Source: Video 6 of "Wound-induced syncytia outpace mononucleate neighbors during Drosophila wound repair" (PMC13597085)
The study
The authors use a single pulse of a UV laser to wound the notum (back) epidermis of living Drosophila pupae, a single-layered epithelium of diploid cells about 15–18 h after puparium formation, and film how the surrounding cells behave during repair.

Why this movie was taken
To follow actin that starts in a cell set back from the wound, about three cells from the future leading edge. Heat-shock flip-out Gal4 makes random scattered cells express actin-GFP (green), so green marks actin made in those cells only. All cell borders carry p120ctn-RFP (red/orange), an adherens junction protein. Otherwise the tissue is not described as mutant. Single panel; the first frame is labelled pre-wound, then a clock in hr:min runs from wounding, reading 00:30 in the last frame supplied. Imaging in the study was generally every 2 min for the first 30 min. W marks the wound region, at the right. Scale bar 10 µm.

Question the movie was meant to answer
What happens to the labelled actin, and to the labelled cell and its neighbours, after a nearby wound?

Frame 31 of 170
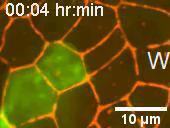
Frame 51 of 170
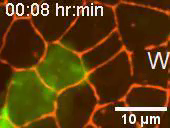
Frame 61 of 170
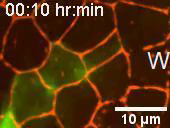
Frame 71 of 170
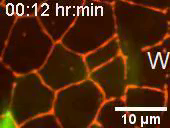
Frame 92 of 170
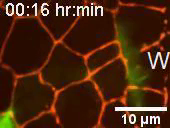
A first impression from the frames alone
The donor-recipient pair empties abruptly between 10 and 12 minutes, before the front band is bright enough to account for it. Seen: the pair and its actin patches are clearly labelled in frame 65 (10 min) and nearly dark in frame 71 (12 min). At 12 min the front cells are only faint and the band is weak; it brightens over the next 4 min. The rear labelled cell stays bright. Frame 65 is brighter than frame 61 although both read 10 min, so the dimming I placed at 10 min (note 4) is unreliable and the main loss is one later step. Inference: a new opening may have suddenly diluted the label into a large compartment, or actin left the imaged plane and was then captured at the front.

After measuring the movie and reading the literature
Labelled cells dim fastest as front cells join
In one film of wounded fly skin, the glowing actin in two already-joined cells faded from about 6 minutes, faded fastest between 10 and 12 minutes just after a cell in front began to glow, and became much more evenly spread as glow gathered at the wound edge.

Not testable here: whether membranes opened, how large the receiving volume was, and what lay at other depths. This is one event in one syncytium, seen in processed images every 2 min.

After a laser wound, actin-GFP from one rear cell spread to a neighbour within 2-4 min. Did this pair then empty abruptly between 10 and 12 min, before the wound-edge band could account for it?

The loss is there but is not an isolated jump. Each exposure is held for ten frames, so frames 61 and 65 are one image and the reader's brightness difference does not exist. The corrected pair signal is 139, 112, 73, 26, 23 at 6 to 14 min. It was already falling and the fall steepened. The 10-12 min interval was the steepest in 2,000 of 2,000 analysis variations. The rear labelled cell, red borders and sharpness show no matching step.

The narrow front cell brightened at 10 min, before the steepest loss, in 2,000 of 2,000 variations. By 12 min the brightest of the four cells was about 2-fold above the dimmest, against about 8-fold at 10 min, though the exact figure depends on background (1.2 to 7.2). The band already held about 55-64% of its 16-min signal. Front cells joining, actin spreading and edge capture would give this order; the opening itself is inferred. Video 3 helps only partly: 2 of 3 large falls coincide with a neighbour gaining label, but the donor's largest fall does not.

The reader's accounting point partly holds: front and band gain less than the pair loses in every version tried, 22-60%. Whether the missing signal later returns is unsettled. With the main background the total is flat after 12 min; with other backgrounds it rises by a median of about a quarter. Actin hidden out of plane and captured later is therefore not excluded, though it is not needed under the main correction. Nor can the shortfall be read as lost actin: the images had rolling-ball, local-contrast and denoising steps, the figure mixes single slices with projections, and successive frames are less alike from 8 to 12 min than just after.

The source paper reports the biology: equilibration within 5 min, redistribution at the edge in ten syncytia, and this very journey. The 2-min step is not described in passages read, and Figure 8 could not be opened. What is left is timing detail on a published result. Raw stacks at seconds intervals would separate a sudden opening from smooth accelerating drainage.

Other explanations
(1) Display processing, focus or projection: about 20% as main cause, about 50% as contributor to the shortfall. For: background subtraction, rolling ball, local contrast and denoising; Figure 8E-F mixes single slices with maximum projections, switch time not established; background falls until about 14 min; high-pass frame correlation is 0.60 and 0.59 for 8>10 and 10>12, then 0.81, although 0.60 also occurs at 18>20 with no intensity step. Against: rear cell, red borders and sharpness show no step; a switch to maximum projection alone should not darken the pair.
(2) Actin left the imaged plane and was captured later at the front: about 10%. For: with varied backgrounds the total rises after 12 min (median 1.23-1.28), and at gamma 2.2 the later band gain exceeds losses elsewhere (1.27). Against: with the main background the total is flat and the band's later gain is covered by pair and front losses (ratio 0.81, 0.66 at gamma 0.5, 0.99 at 1.5). Not excluded; depth is unseen.
(3) Leak or degradation: about 3%; would fit the shortfall, no direct evidence.
(4) Bleaching: about 2%; rear labelled cell stays bright.

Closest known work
PMC13597085 (source, opened) is the nearest: same cells, same transfer, equilibration and edge redistribution. Left as new: only the 2-min timing (accelerating loss, steepest at 10-12 min) and the display-level budget of one syncytium. PMC479041 (opened, selected passages): larval wound syncytia over hours; no actin cable seen and no clonal actin transfer in passages read. PMC7860123 (opened, selected passages): adult epithelial wound syncytia by fusion and endoreplication; no minute-scale transfer in passages read. PMC10943363 (abstract only): ploidy rise in the wounded notum. PMC10327115, the linked earlier version, could not be opened.

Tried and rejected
My earlier statements that four cells are level and that the missing label never returns were weakened after varying background, ROI and gamma. My earlier reading of Video 3 as a clean parallel was narrowed to 2 of 3 falls. Watershed failed for front cells, so boxes and polygons were used. The rear cell is cropped and nearly saturated, used only as a no-step check. The wedge ROI overlapped the scale bar. Video 2 was rejected as a test because of saturation. Seven searches returned no separate report of clonal actin emptying in wound syncytia.

